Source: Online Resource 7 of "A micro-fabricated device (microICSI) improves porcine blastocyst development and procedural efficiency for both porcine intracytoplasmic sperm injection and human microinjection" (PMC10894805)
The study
The authors 3D-print an array holding up to 20 oocytes in individual numbered microwells, to be used for intracytoplasmic sperm injection (ICSI) without a holding pipette or suction. They compare it with conventional ICSI in in vitro matured porcine oocytes, for handling and embryo development, with a human pilot.

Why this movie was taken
It shows the polar body orientation step for 10 denuded porcine oocytes in microwells 1-10. Each microwell has a slot for the injection pipette, an injection hemisphere meant to cup the oocyte, and a printed number in the focal plane. The operator uses only the injection pipette, seen at the left; the target is the polar body at 6 or 12 o'clock. Single greyscale transmitted-light view, no fluorescent markers; 10x objective, 2x magnifier; scale bar 250 µm. The printed clock runs from about +3:21 to +6:30 (min:s).

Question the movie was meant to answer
How are oocytes handled and oriented inside the microwells with the injection pipette alone, and what pipette movements does this involve?

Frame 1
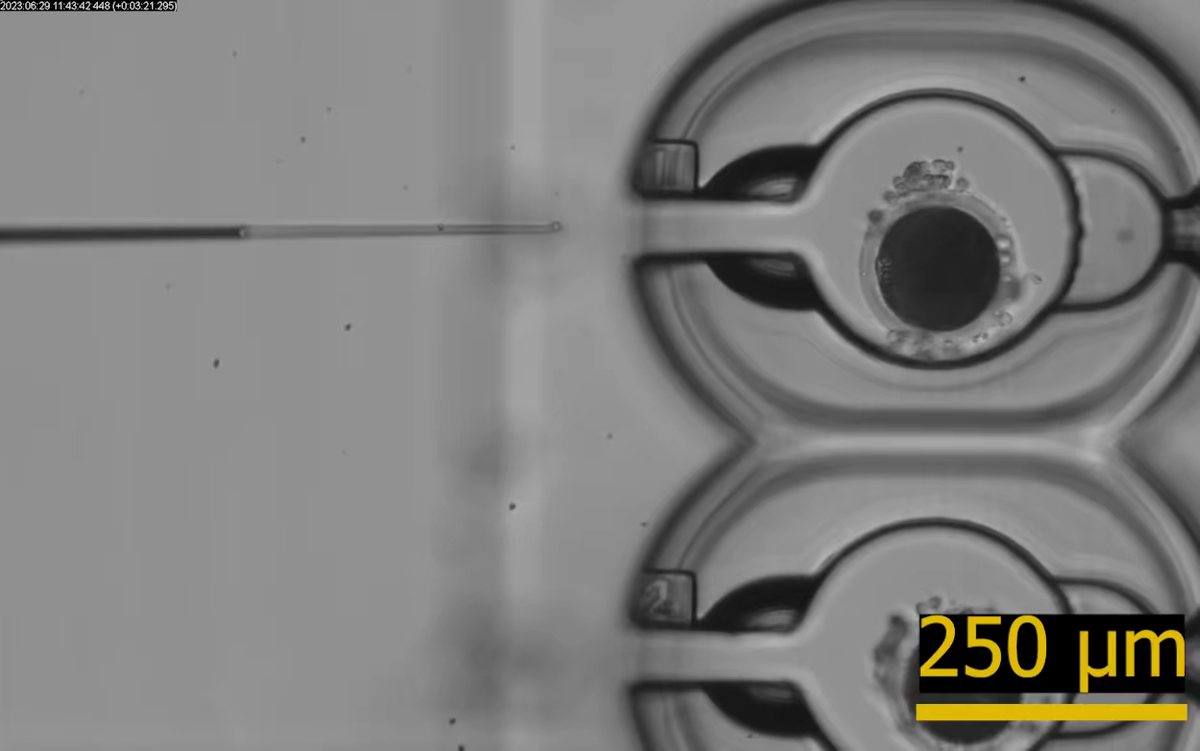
Each microwell holds one in vitro matured pig oocyte, normally arrested at metaphase II with its spindle close to the first polar body. The polar body is therefore a landmark, though an imperfect one: placing it at 6 or 12 o'clock keeps the needle's path through the equator away from the spindle and chromosomes. The ooplasm, about 110 µm across, looks almost black because pig oocytes are packed with lipid droplets that scatter light, which also hides the spindle. Around it, the zona pellucida forms a pale glycoprotein shell that takes the mechanical contact and that the oocyte normally turns with. Granular clumps on the zona of oocyte 1 are probably cumulus cells left after denudation; they could mask the polar body or make the zona stick to the well.

The test is whether pushes from the pipette alone can roll a cell that nothing holds by suction, and whether the injection hemisphere can then brace it.

For now the system is at rest. Oocyte 1 lies free in the round chamber, clear of the hemisphere at the far end, with an evenly round ooplasm and no visible dent. The pipette is still outside the slot, oocyte 2 waits in the next well, and I cannot identify a polar body with confidence.

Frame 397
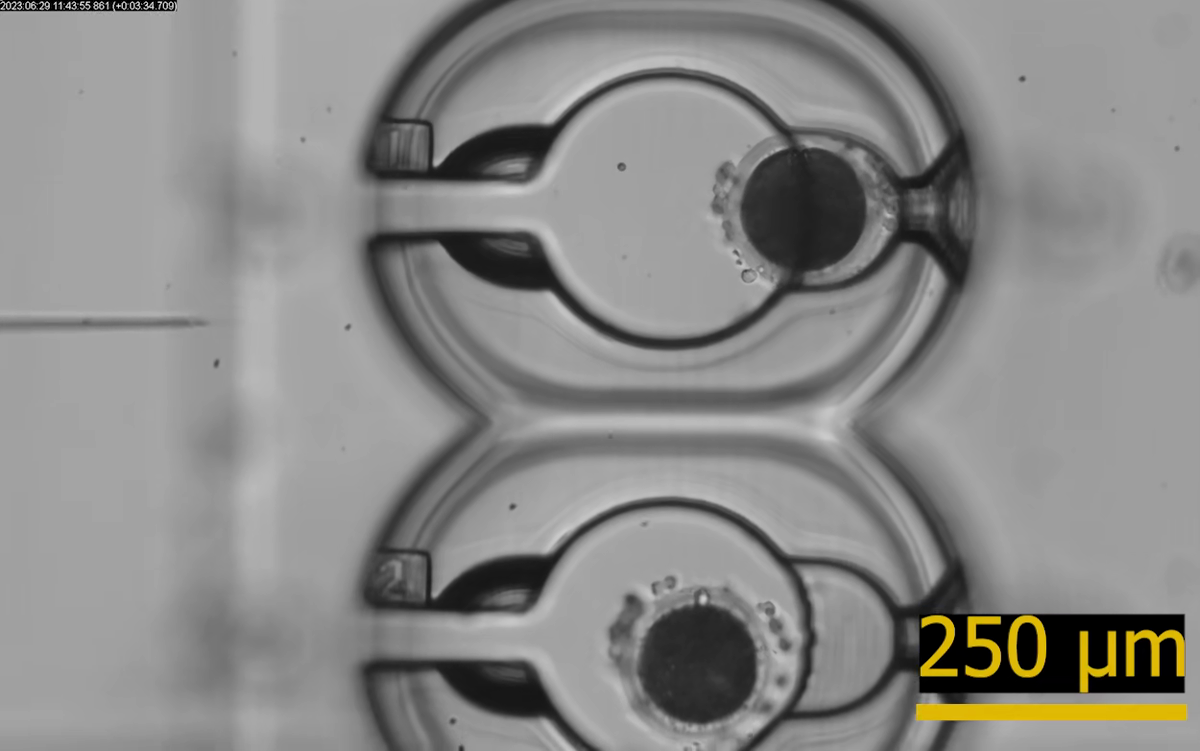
Oocyte 1 rolls and is driven about 120 µm into the hemisphere, so the pipette alone can both turn the cell and seat it. Several short pushes alternate: those on the zona above the oocyte's centre, on the slot side, add torque and roll it, while those nearer its centre mostly slide it forward. The residual clumps act as markers: the upper one swings toward the hemisphere while the lower one comes round to face the slot, about a quarter turn clockwise, mostly within 4 to 5 s.

A small cluster of vesicle-like granules at the ooplasm edge, first facing the slot, climbs with them from about 9 o'clock through 10 and 11 to about 12, where it stays just visible under the chamber edge. Zona and oocyte therefore turn together. The cluster could be a fragmented first polar body, which would then be on target, but coarse granules within the ooplasm would look similar.

The ooplasm stays round, so the zona probably spread the load. With the pipette withdrawn, oocyte 1 stays put, cupped without suction; whether it resists needle entry is untested. Oocyte 2 is unturned.

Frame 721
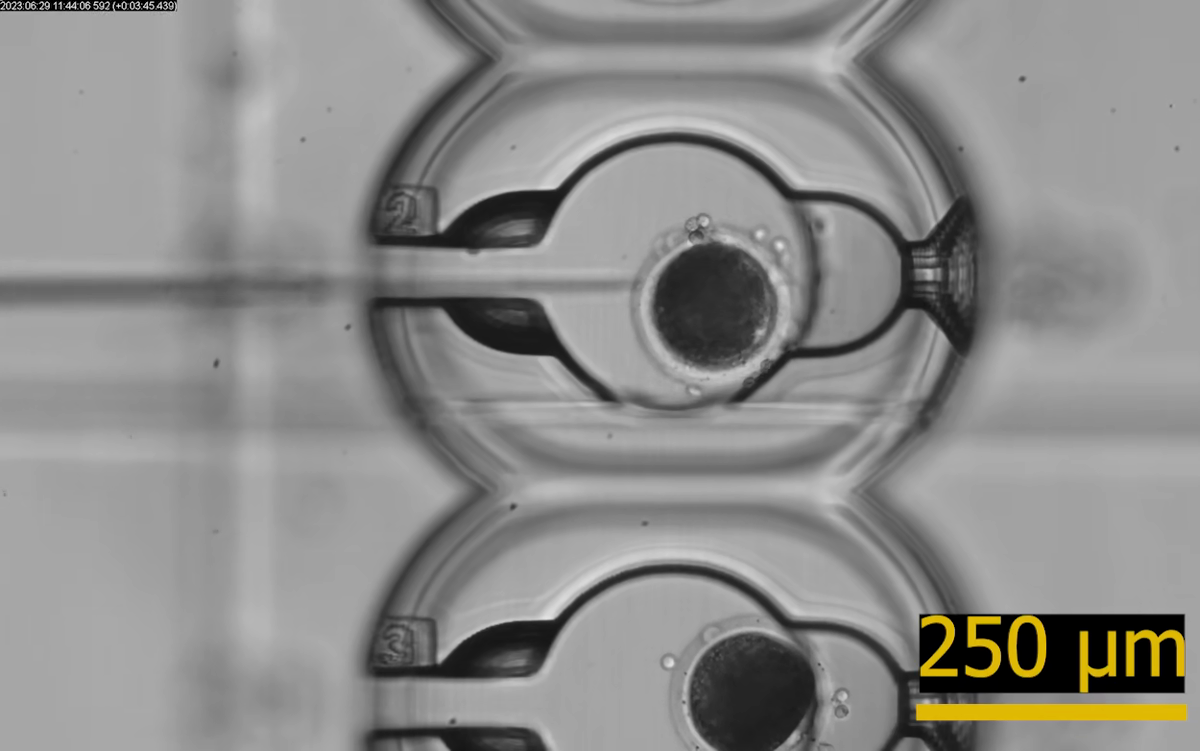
Oocyte 2 turns mostly out of the viewing plane, unlike oocyte 1, which rolled in it. A small bright body at the top edge of the ooplasm, possibly its polar body, shows early on but fades once the operator refocuses on the cell's widest outline, so it probably lies off the equator. The pipette tip is now out of focus against the zona, suggesting it pushes above or below the equator.

The residual cumulus cells show the axis: over about 4 s, the clump facing the slot and many cells facing the hemisphere leave focus, while a pair near 12 o'clock and debris near 6 o'clock barely move. The oocyte therefore probably rolls about its 6–12 o'clock axis, which could bring an off-plane polar body into focus, though none is identifiable now.

The cell shifts only slightly toward the hemisphere, so turning precedes seating here, and its ooplasm stays round. Loss of a few clump cells by rubbing is possible. Oocyte 3 is untouched.

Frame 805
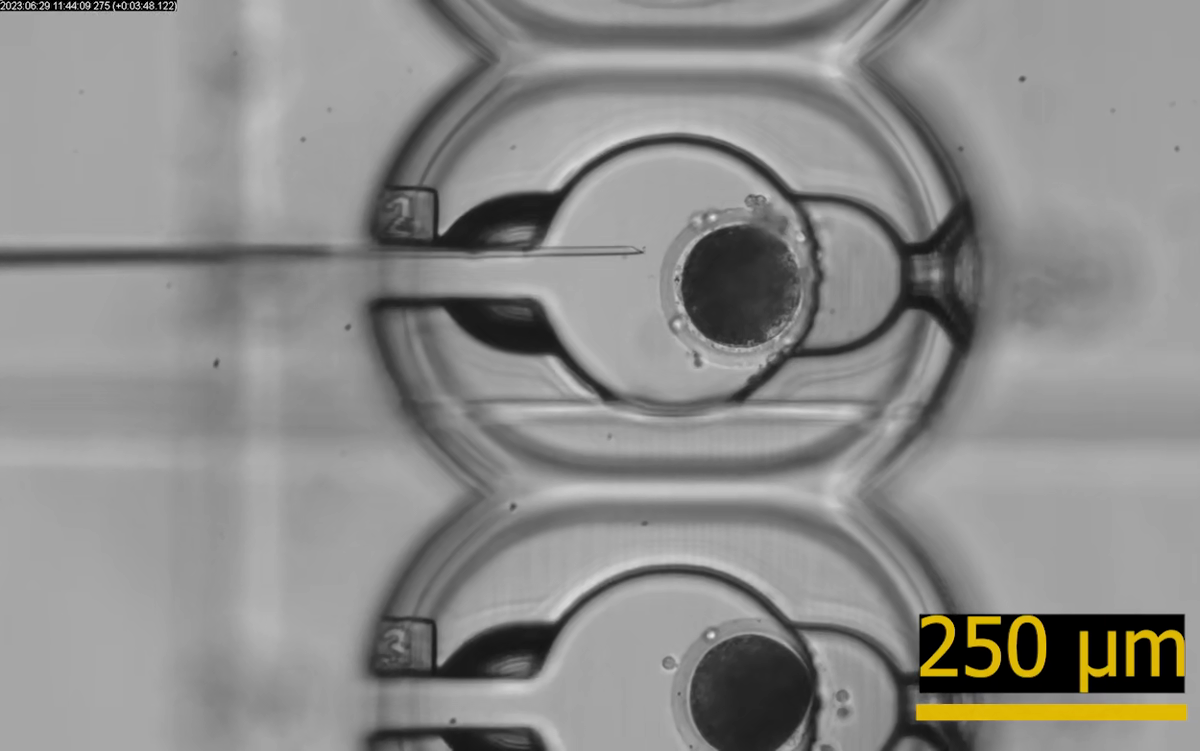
Oocyte 2 now reaches the mouth of the hemisphere, and the same push adds an in-plane roll to its earlier out-of-plane turn. In well under a second it slides about 30 µm toward the hemisphere and 12 o'clock. The cumulus clump near 12 o'clock and the debris near 6 o'clock both swing some 20-30° clockwise, as expected when the zona is pushed above centre from the slot side.

The pipette then backs off and the oocyte neither rolls back nor drifts, although most of it still lies in the round chamber. Its weight on the well floor and contact with the chamber edge probably hold it, perhaps helped by sticky cumulus remnants. The ooplasm stays round, with no lasting dent.

The last change is mainly refocusing: the zona outline and pipette tip are now sharp together, suggesting the operator is checking the polar body and aligning the needle with the equator. Fine granules appear in the narrow gap between zona and ooplasm facing the slot, but cumulus cells and a hazy clump near 12 to 1 o'clock still obscure the zona, and I cannot confirm a polar body. Oocyte 3 is unturned.

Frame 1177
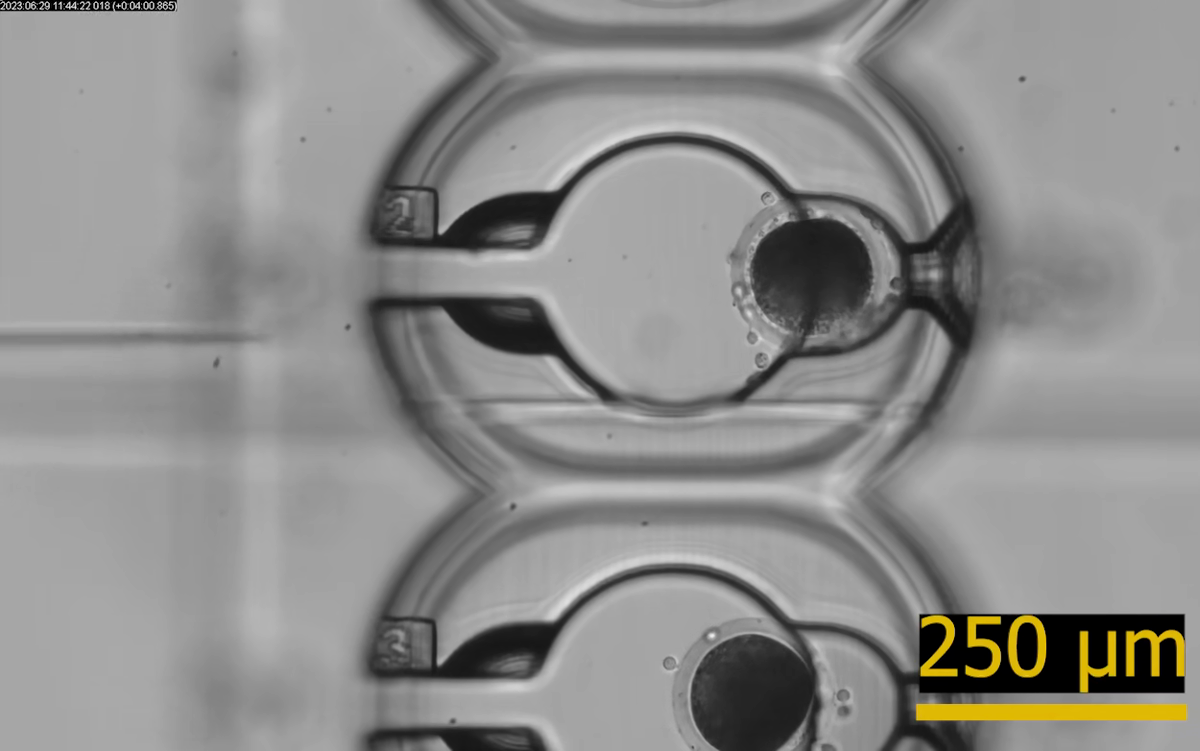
Oocyte 2 is now seated, driven about 70 µm from the mouth of the hemisphere into the cup while it rolls roughly a quarter turn clockwise. At first nothing happens. From about 3:53 the pipette alternates: contacts above the oocyte's centre each turn it a step, and contacts near or below the equator slide it forward. The hazy cumulus clump is carried from about 1 to 4-5 o'clock and a slot-side cell from about 8 to 11. The turning continues after the zona has entered the cup, so sticky cumulus remnants have not locked it to the wall.

The best polar body candidate so far now shows. An elongated cluster of granular bodies lies in the perivitelline space, between zona and ooplasm, and slightly flattens the ooplasm beside it. It moves with the zona from about 9-10 o'clock, facing the slot, to about 11 and finally close to 12. Its place inside the zona argues against a cumulus cell, so it is probably a fragmented first polar body brought near its target, although other perivitelline debris remains possible.

The ooplasm stays nearly round and the oocyte remains cupped after the pipette leaves. The pipette is already shifted toward oocyte 3, suggesting the operator accepts this orientation.

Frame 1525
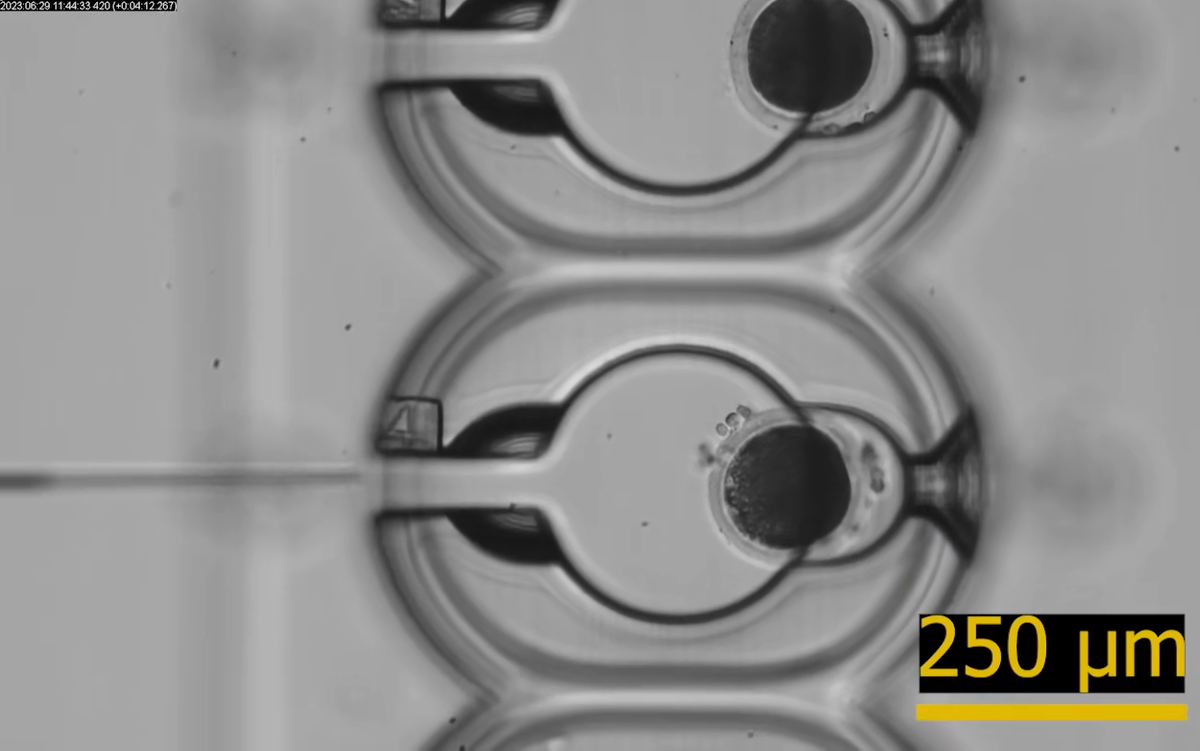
Oocyte 3 turns and seats through a few alternating pushes, travelling about 50 µm into the hemisphere. Starting at about 4:04, the pipette touches the zona facing the slot and slides the cell forward, then presses above centre and both rolls it and drives it into the cup by about 4:07. A second round begins near centre and ends at about 4:09 above centre. It adds little travel but turns the cell about 20° more, so the cup now limits depth yet still allows pivoting. Specks on the zona swing from about 7:30 to just past 9 o'clock and the outer cell from 10 to 11, a clockwise roll of about 45° in all.

That last press flattens the slot-facing ooplasm beneath the tip. After release the outline stays slightly squared for at least a second, so the load did reach the ooplasm through the zona here, probably without harm.

No polar body can be confirmed. The bright body near 11 o'clock sits at the outer zona, so it is more likely a cumulus cell. Bright flecks between zona and ooplasm near 4-5 o'clock early on could be one, but the chamber edge soon hides them.

Loose cells already in the cup end up along its 5 o'clock wall, so they did not block seating. The oocyte stays cupped as the stage moves to well 4. Oocyte 4 is unturned, with cumulus debris between it and its cup.

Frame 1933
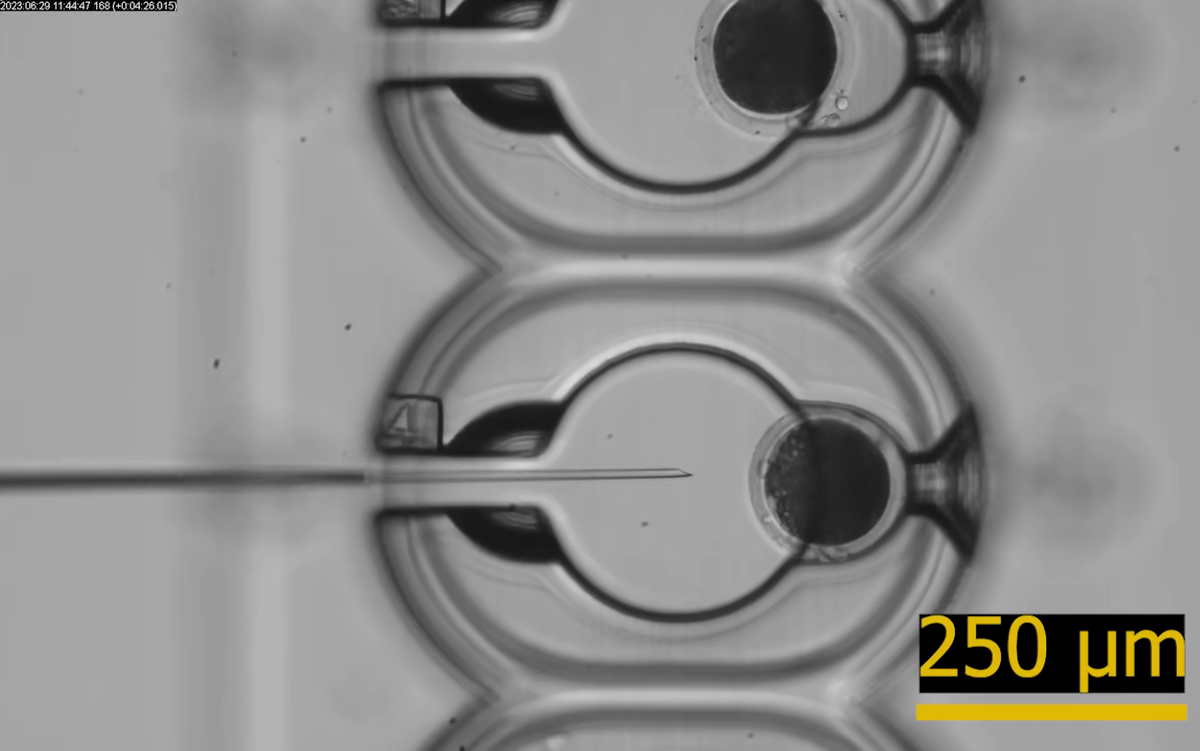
Oocyte 4 seats while its neighbour loses its seat. Over several pushes oocyte 4 travels about 35 µm into the hemisphere. The pipette first presses the zona slightly below centre, then alternates above and below it; the above-centre contacts roll the cell. The cumulus clump on the cup side moves from about 3 to 4 o'clock and then toward 5-6, while the cells near 10-11 o'clock are carried to 11-12 and lost against the rim of the cup. The matched movement on both sides shows a clockwise roll, most of it in the viewing plane. A pale notch at the ooplasm margin also climbs, from about 7:30 to 8:30 on the slot side, with small bodies near it. One could be the polar body, but I cannot separate it from overlying cells. The ooplasm stays round.

Oocyte 3 slips about 30 µm back toward its slot. It creeps about 5 µm before oocyte 4 is even touched, slips some 20 µm within about 2 s during the pushes on oocyte 4, then stays nearly still. It was therefore not securely cupped: contact and weight do not reliably hold an oocyte. Slow rebound from being pressed into the cup may have begun the slip, and fluid movement or vibration from handling probably completed it.

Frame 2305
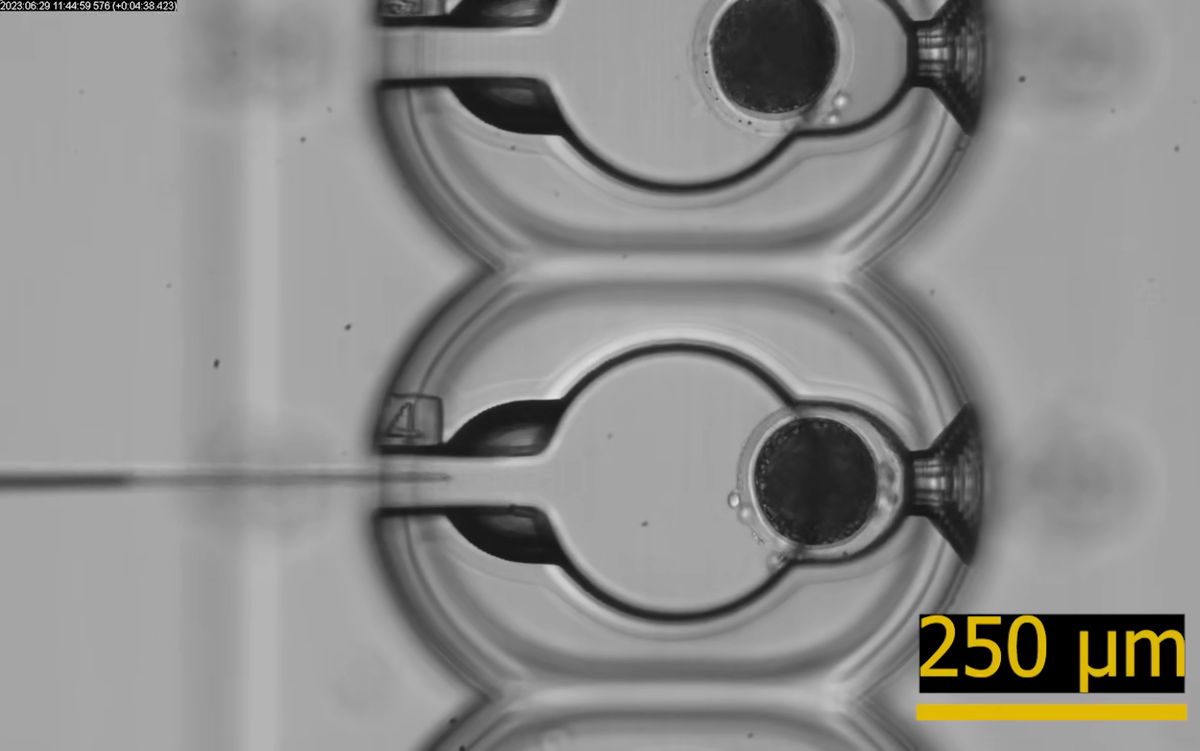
Oocyte 4 is being reoriented inside the cup, with little net travel. The pipette first presses the zona above centre. Clusters of cumulus cells come into view on the slot-facing zona, more than refocusing alone easily explains, so the cell probably turns out of plane. From about 4:34 the tip works lower, at the centre and then up to about 15 µm below it. The clusters swing from about 10:30 and 8:45 to about 8:30 and 6:45, most of it within 2 s. This counterclockwise roll of roughly 60° reverses the earlier direction, as expected once the push passes below centre or the tip strokes the zona downward.

Small bodies now lie beside the ooplasm at about 3 o'clock. They could be polar body fragments or cumulus cells trapped against the cup. If they are the polar body, the target is missed, yet the pipette is withdrawing.

The ooplasm stays round. Oocyte 4 settles about 10 µm back toward the slot, a slight recoil from the cup wall, while oocyte 3 stays partly unseated without slipping further.

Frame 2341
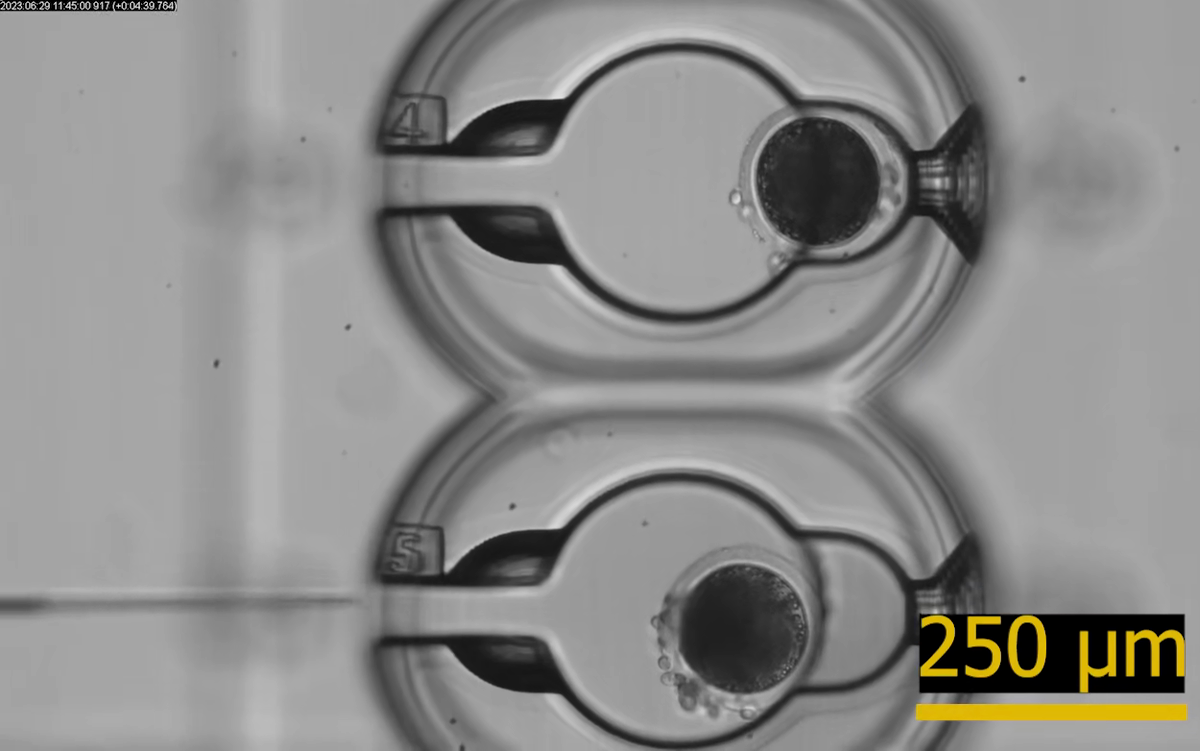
Oocyte 4 keeps its position and orientation as the stage carries it about 280 µm in roughly a second. The slot-facing cumulus cells and the small bodies at 3 o'clock stay in place around the ooplasm, so the cup holds the cell through the flow and inertia of a quick stage move. This suggests that stage travel alone may not have dislodged oocyte 3, which slipped during the pushes on oocyte 4. The operator leaves oocyte 4 with its polar body still unconfirmed.

Oocyte 5 comes into view unturned. It lies at the mouth of the hemisphere, about 15 µm off the slot axis toward 6 o'clock. Residual cumulus cells coat its zona from about 9 to 6 o'clock, where they could hide a polar body and cushion the pipette. The ooplasm is round and I see no clear polar body. The pipette, held clear of the array during the move, now approaches the slot about 25-30 µm above the oocyte's centre; a push along that line would probably roll it clockwise while seating it.

